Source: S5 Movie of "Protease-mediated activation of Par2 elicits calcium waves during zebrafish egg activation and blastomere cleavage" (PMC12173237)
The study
The authors study zebrafish egg activation and early cleavage, using protease inhibitors, calcium imaging and CRISPR mutants of par2a, which encodes a cell surface receptor (a GPCR) activated by extracellular serine proteases.

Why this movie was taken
To follow movement of material inside the egg. Fluorescent latex beads (green) were injected at the vegetal pole of naturally fertilized eggs at about 5 min after fertilization, and the eggs were mounted on their side in agarose. Left panel: wild type (WT). Right panel: egg from a par2a homozygous mutant mother (labelled par2a−/−). Green beads are overlaid on a grey image of the egg; red arrowheads mark tracked beads. The beads are passive tracers and do not label a particular structure. Confocal time-lapse, one frame every 45 s, 75 frames, printed clock 0 to 3330 s (about 55 min). The clock appears to count from the start of recording, not from fertilization. Scale bar 100 µm.

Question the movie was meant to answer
Do the beads move within each egg over this period, where do they go, and does this differ between WT and mutant?

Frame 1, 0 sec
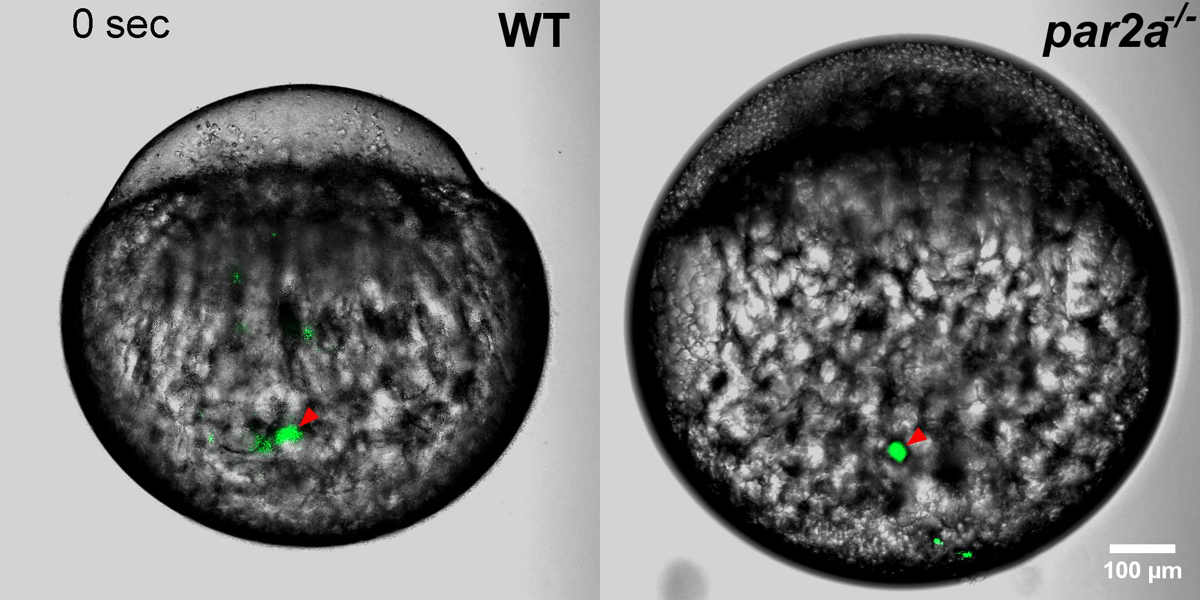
The zebrafish egg is a single huge cell in which yolk and cytoplasm start out intermingled. In normal eggs, activation triggers a calcium rise, cortical granule exocytosis and actomyosin-driven flow. Yolk-free cytoplasm then streams between the yolk globules to the animal pole and builds the blastodisc, the cap that will cleave while the yolk stays uncleaved. The beads have no target of their own, so they report whether the interior around them is being carried along. The experiment asks whether that transport needs maternal Par2a, a receptor that could link extracellular proteases to activation.

The wild-type egg has already segregated much of its cytoplasm: a clear, uncleaved blastodisc bulges above the yolk. Streaks along the animal-vegetal axis of the yolk are probably streaming channels. Most beads remain in the vegetal yolk, in one large clump with a smaller companion beside it, but a few lie nearer the blastodisc, suggesting some transport or spread since injection.

The mutant egg is rounder and larger, with a darker, granular cap that hardly breaks its spherical outline. Its yolk looks coarsely mottled, with only faint axial streaks just beneath the cap, and its beads sit in one compact vegetal clump plus two specks near the vegetal cortex. This fits poor cytoplasmic segregation, although one still frame cannot show whether flow is absent or merely late.

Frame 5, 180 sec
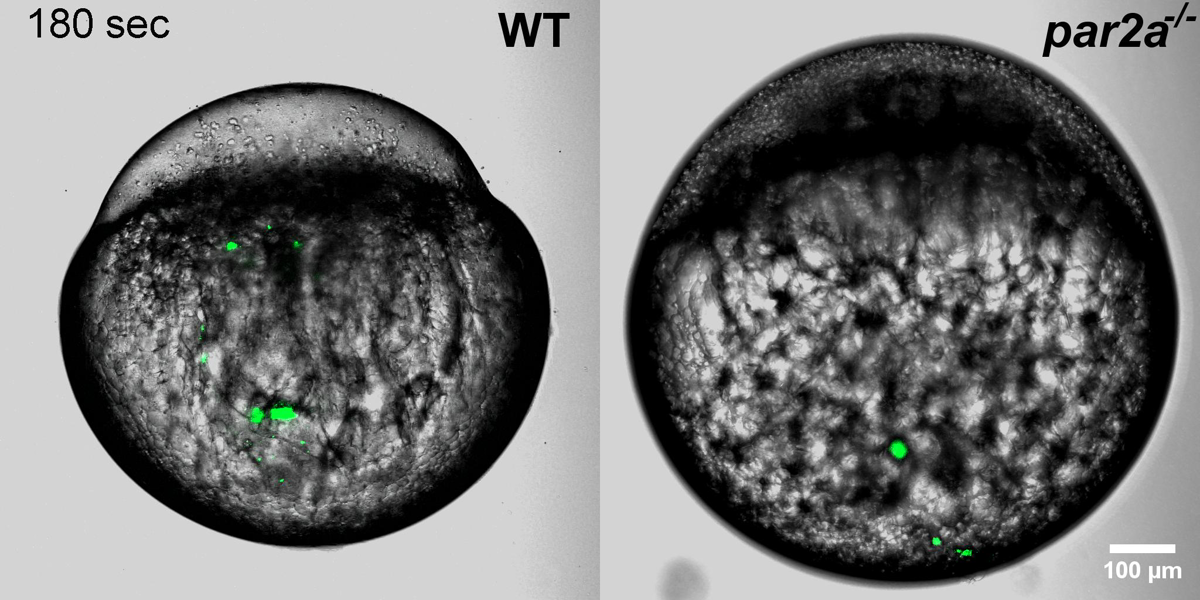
The wild-type egg is actively carrying its interior toward the animal pole, fastest along the central and one lateral path. A central bead travels about 135 µm in 180 s, steadily at first, then more slowly near the blastodisc base. Lateral beads climb at a similar 40 µm/min, while the large vegetal clump rises only about 10 µm/min, perhaps because it is wedged among yolk globules. Another bead slows and nearly stops just below the blastodisc, as if the yolk interface retains it. A few beads below the clump barely move or slip slightly vegetally, so this is directed but uneven flow, not diffusion. In other zebrafish work, actin flow toward the animal pole carries cytoplasm while actin comets keep yolk granules out of the blastodisc (PMC10284390); these beads fit that but do not show the motor.

The mutant's clump and vegetal specks stay in place. Its yolk texture changes subtly beneath the cap, where the faint axial streaks sharpen, so slow local motion there remains possible, but the vegetal interior is not being transported.

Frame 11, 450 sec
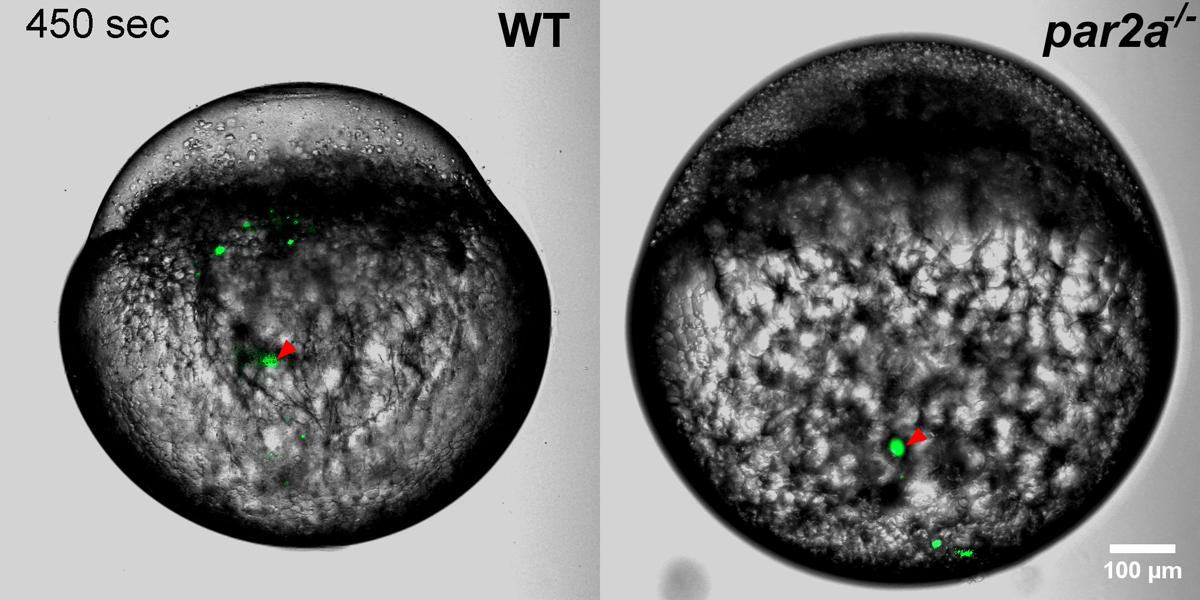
The wild-type egg is still pumping its interior animalward, and the deep yolk is now carried faster. The tracked vegetal clump rises about 80 µm in 270 s, peaking near 20 µm/min against roughly 10 before, so it was not firmly wedged; it has probably been drawn into a streaming path. Its dimming at the end fits beads leaving the focal plane. A lateral bead climbs at about 40 µm/min, then slows to under 10 as it nears the beads already at the blastodisc base. More small beads collect there, while the largest one drifts sideways and slightly vegetally. Streaming cytoplasm is probably turning or slowing at that interface, with yolk holding back the beads. The deepest beads barely move.

The mutant's clump shifts only about 5 µm and its vegetal specks stay put. The yolk beneath its cap rearranges subtly and the faint axial streaks blur, so the egg is not static, but long-range transport of its vegetal interior remains absent.

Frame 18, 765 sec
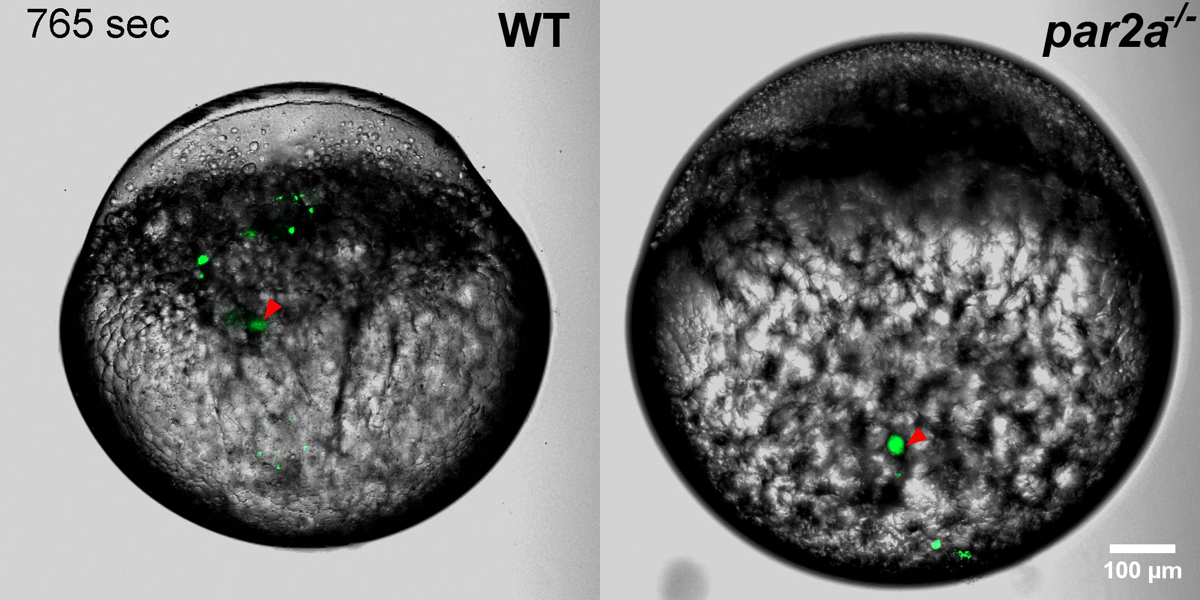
The wild-type egg is still streaming, but the tracked clump is losing speed well short of the blastodisc. It rises at about 20 µm/min for the first 90 s, about 10 over the next 90 s, then under 5, gaining roughly 55 µm and stopping some 200 µm below the cap. It dims, and its smaller companion fades to a haze, so both are probably slipping out of the focal plane rather than breaking up. The fine, branching streaks thin out while one thick axial streak emerges to the side, so the flow is probably rerouting into fewer channels, leaving the clump behind. Small beads continue 20–30 µm into the blastodisc base, whereas the large lateral bead moves about 30 µm outward and vegetally. Deep beads also move in opposite directions: one sinks about 20 µm while the lowest rises about as far. Yolk is probably being displaced as cytoplasm rises, though not in one simple downward return. From about 540 s the blastodisc's in-focus edge separates from its outer outline, so its profile is changing, but no cleavage furrow is clear yet.

The mutant's clump moves about 5 µm and its vegetal specks stay put. Its upper yolk looks somewhat finer, suggesting local rearrangement without bulk transport. A merely late onset looks less likely, though not excluded.

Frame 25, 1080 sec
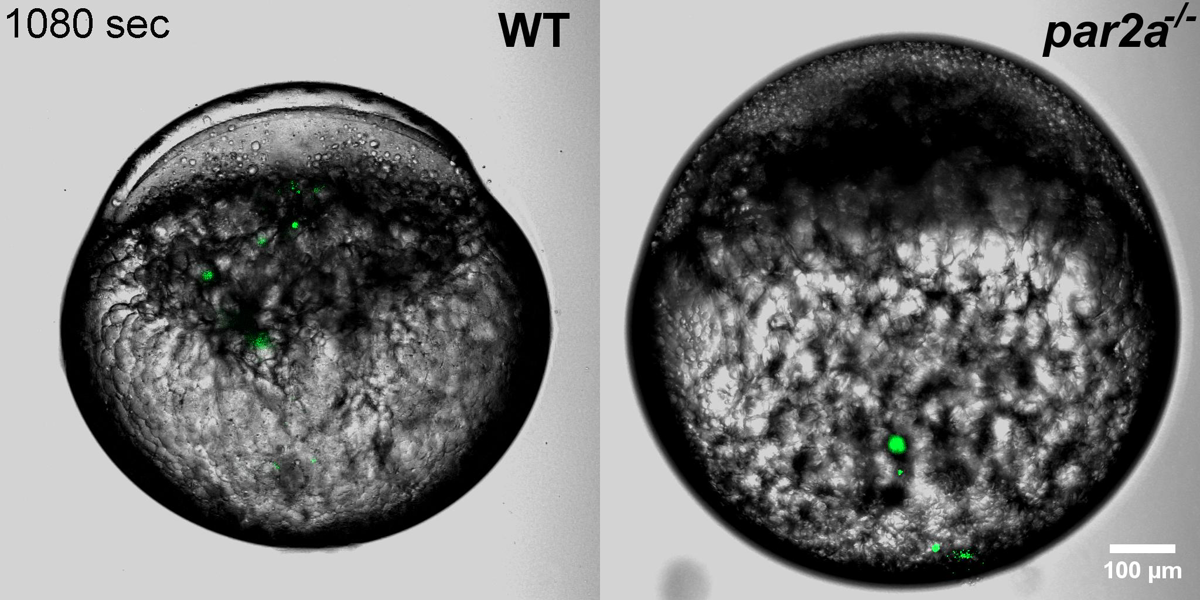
The wild-type egg's animalward transport has stalled, and its mid-yolk is now carried gently back. The tracked clump stays put until about 900 s, then sinks roughly 25 µm by 1080 s (near 8 µm/min). The large lateral bead also descends about 25 µm and two deep beads sink 15–20 µm, while the lowest beads hold still and small beads at the blastodisc base rise about 10–15 µm. The thick axial streak breaks up, so that channel was transient. This fits weaker streaming with yolk displaced vegetally; other zebrafish work links streaming to bulk actin flows driven by the cell cycle (PMC10284390), so a pause is possible. The blastodisc's in-focus edge shifts only a further 5–10 µm inward, to about 35 µm inside an outer outline that does not move, and its margin begins to indent. The cap is therefore changing shape, but the still outline means overall cortical contraction is only a guess. No cleavage furrow is visible.

The mutant's clump and vegetal specks stay essentially still, its cap does not bulge, and its yolk remains coarse, so it shows neither the wild-type flow nor this return.

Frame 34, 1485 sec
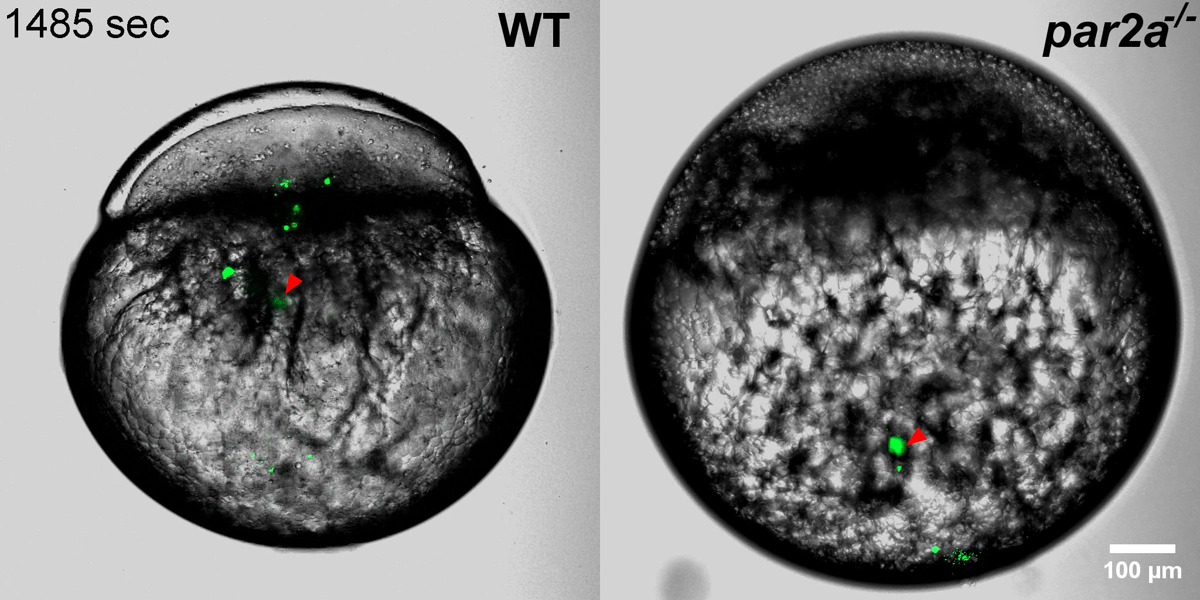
The wild-type egg has restarted streaming, so the stall was a pause. The tracked clump sinks another 10 µm until about 1170 s, turns, then accelerates from about 5 to just over 20 µm/min, a net gain of some 60 µm. Its blurred companion rises alongside it, out of focus. New axial channels lengthen from the blastodisc base into the yolk as the clump speeds up, so they probably carry this second pulse. Meanwhile the large lateral bead shifts about 30 µm toward the axis, as if drawn toward these paths. Beads at the blastodisc base barely rise but already begin to part sideways, their two sets separating by some 30–35 µm, while the deepest ones nearly stay put. The animalward pulse therefore acts mainly in the mid-yolk, and cytoplasm inside the blastodisc is probably turning outward. The blastodisc margin indents further and its base sharpens, showing continued segregation. This strengthens the link to the cell cycle, though no furrow or actin is seen.

The mutant's clump and vegetal specks remain still, and it shows no second pulse; only its yolk texture shifts slightly beneath the cap.

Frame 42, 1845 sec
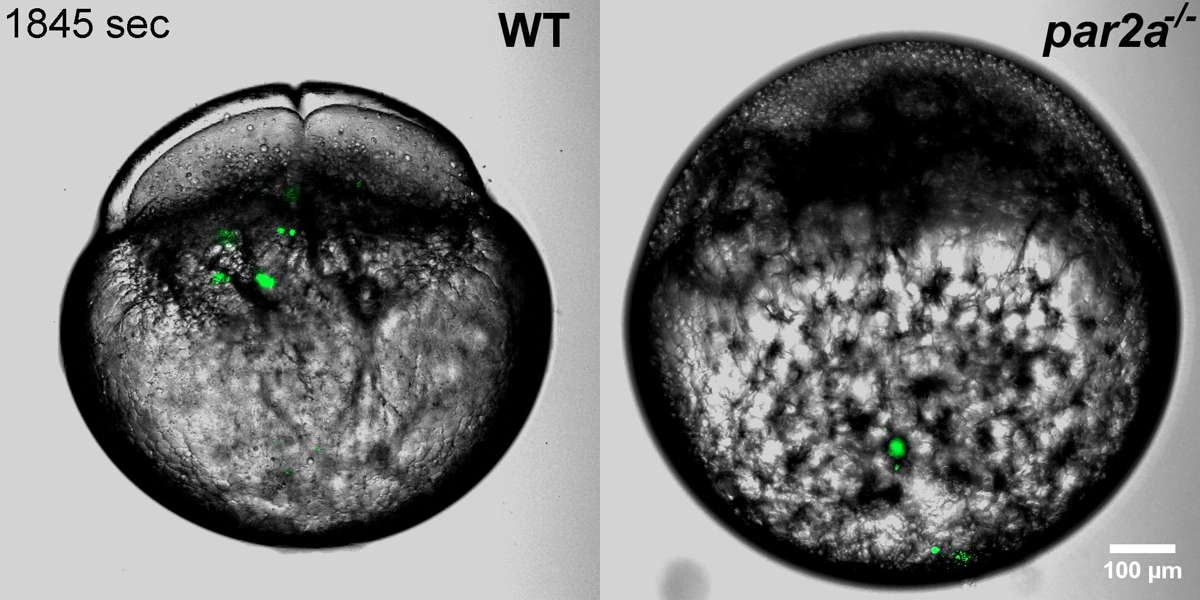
The wild-type egg ends its second streaming pulse and begins first cleavage. The tracked clump rises at about 17 µm/min until roughly 1620 s, slows and halts by 1665 s, then slips back about 12 µm and toward the side, while the finer axial channels break up. A notch then appears at the animal pole at 1710 s and becomes a furrow cutting into the blastodisc by 1800–1845 s. Streaming therefore stops just before cytokinesis, which supports cell-cycle control, though actin and spindle remain unseen.

The two sets of small beads at the blastodisc base part faster, moving about 35 and 50 µm in opposite directions, starting before the furrow shows, and end up on opposite sides of the cleavage plane. Something is carrying cytoplasm toward the future daughter cells: expanding asters, or contraction of the bulk actomyosin gel away from the midplane, as proposed from frog extract and embryos and from medaka (PMC13640693, a preprint); the beads cannot tell these apart. The tracked clump's companion comes back into focus near the lateral bead and closer to the blastodisc, so it too was carried up while outside this plane.

The mutant forms no furrow and its beads stay put; only the yolk beneath its cap rearranges slightly.

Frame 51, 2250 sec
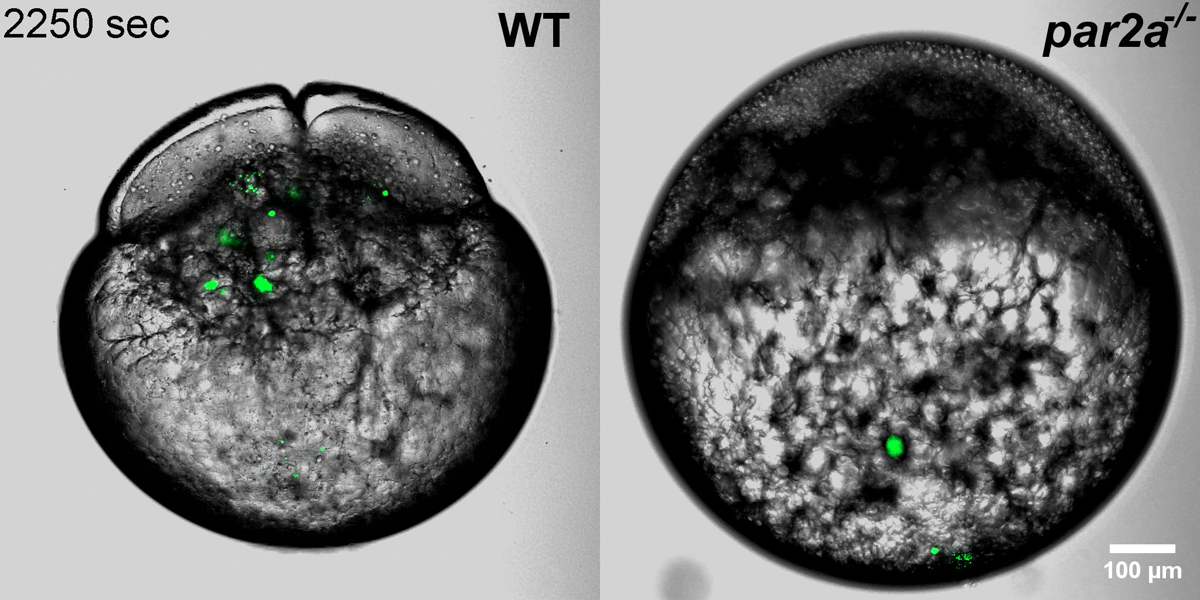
The wild-type egg has finished surface ingression of its first furrow, and its flows are now local. The notch widens and deepens as the two blastomeres round up on either side; the yolk below stays undivided. A small bead in one blastomere moves steadily outward by about 40 µm (about 6 µm/min), while a speckled cluster in the other shifts some 15 µm the opposite way. Because this spreading continues after the furrow appears, aster growth need not explain all of it; rounding and furrow-linked cortical flow could contribute.

Just below the furrow, two beads that began side by side separate along the animal-vegetal axis, one rising about 25 µm, the other sinking about 40 µm, so opposing streams run close together. The large clump barely moves: there is no third mid-yolk pulse yet, although fine branching channels, probably cytoplasm, open along one yolk flank from about 2100 s.

The mutant's clump moves under 5 µm and its specks stay put. Thin strands sharpen beneath its cap, but there is still no furrow and no bulk transport.

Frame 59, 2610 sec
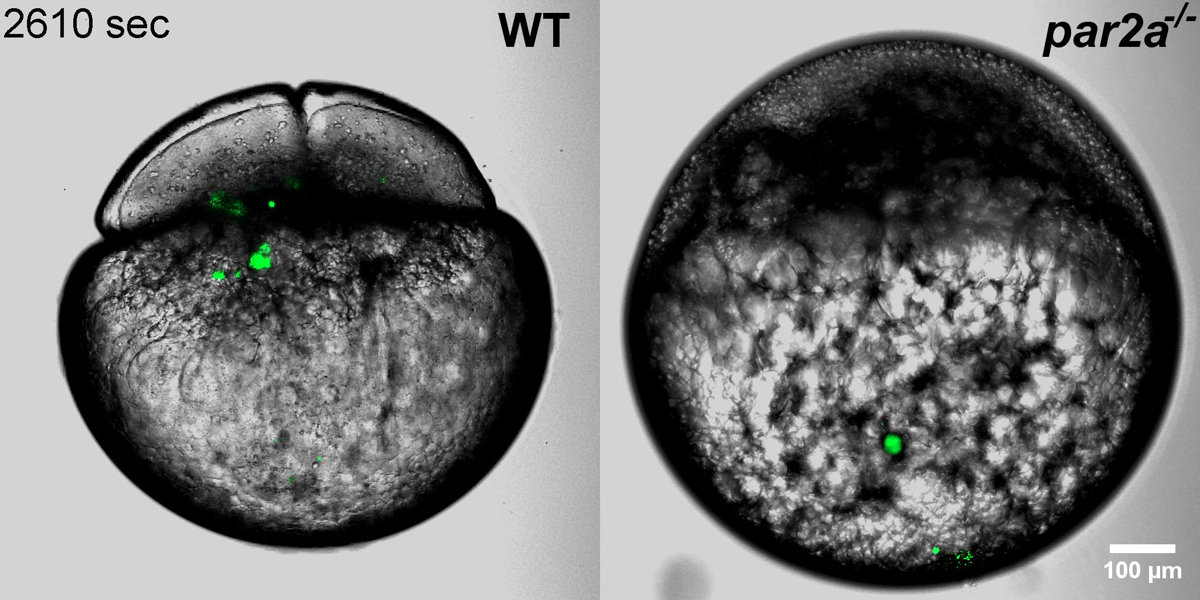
The wild-type egg starts a third streaming pulse after its first cleavage. The large clump sits still until about 2385 s, then rises steadily at roughly 10 µm/min, gaining about 35 µm. Its companion clump, of similar size, climbs about 50 µm into the dark base of one blastomere and splits in two, so large clumps can be carried as far as this boundary. Meanwhile two deep beads sink 10–15 µm, which fits yolk being displaced downward. The small bead that had sunk now rides up beside the large clump, so the opposing stream below the furrow was short-lived.

Cytoplasm and yolk separate further: the arched, mottled boundary beneath the blastomeres clears and flattens into a sharp, nearly level base. The blastomere beads stop spreading outward, although one rises about 20 µm, as if lifted by incoming cytoplasm. A pause around cytokinesis followed by restart again fits cell-cycle control, but this pulse is slower than the second, probably because less cytoplasm remains to move. No second furrow is visible.

The mutant's beads stay put and it forms no furrow; only local texture shifts below its cap.

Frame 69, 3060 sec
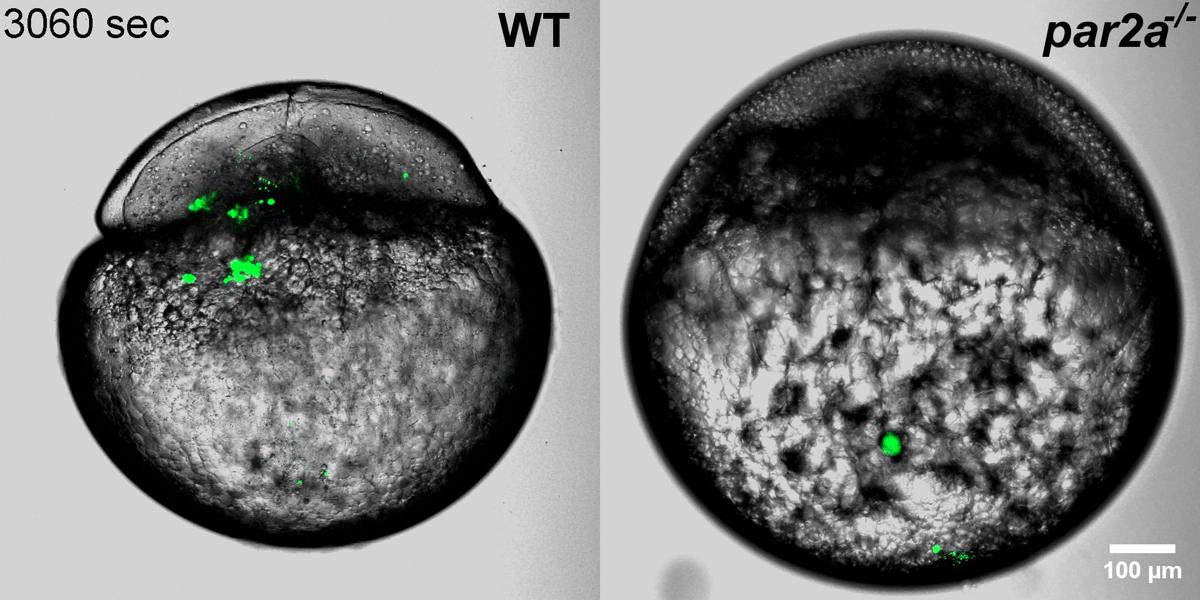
The wild-type egg ends its third streaming pulse and starts remodelling its blastomeres again. The tracked clump rises only about 15 µm more, turns near 2745 s, then sinks about 25 µm while drifting 20–25 µm sideways (roughly 7 µm/min). It stays below the dark base line, yet its similar-sized companion, now in two pieces, lies on the blastomere side of that line. Size alone therefore does not keep beads out; the tracked clump probably sits in a slower path or arrives as the pulse fades. No strong axial channel remains, and the yolk globules below the blastomeres become more distinct, consistent with drained cytoplasm.

As streaming ends, material in the two blastomeres spreads outward again: one companion piece moves about 25 µm one way and a small bead about 30 µm the other. Similar spreading accompanied first cleavage, so this could be second-cycle asters. But the lateral bead in the yolk also shifts some 45 µm outward, so the flow is not confined to the cells. From about 2835 s the notch closes, the first furrow thins to a seam and an arched line appears below it. The blastomeres are probably flattening and adhering; the arch may be a second furrow seen face-on, but this view cannot confirm that.

The mutant's clump and vegetal specks stay put and it forms no furrow. A pale lobe bulges into the base of its cap, so its interior rearranges only locally.

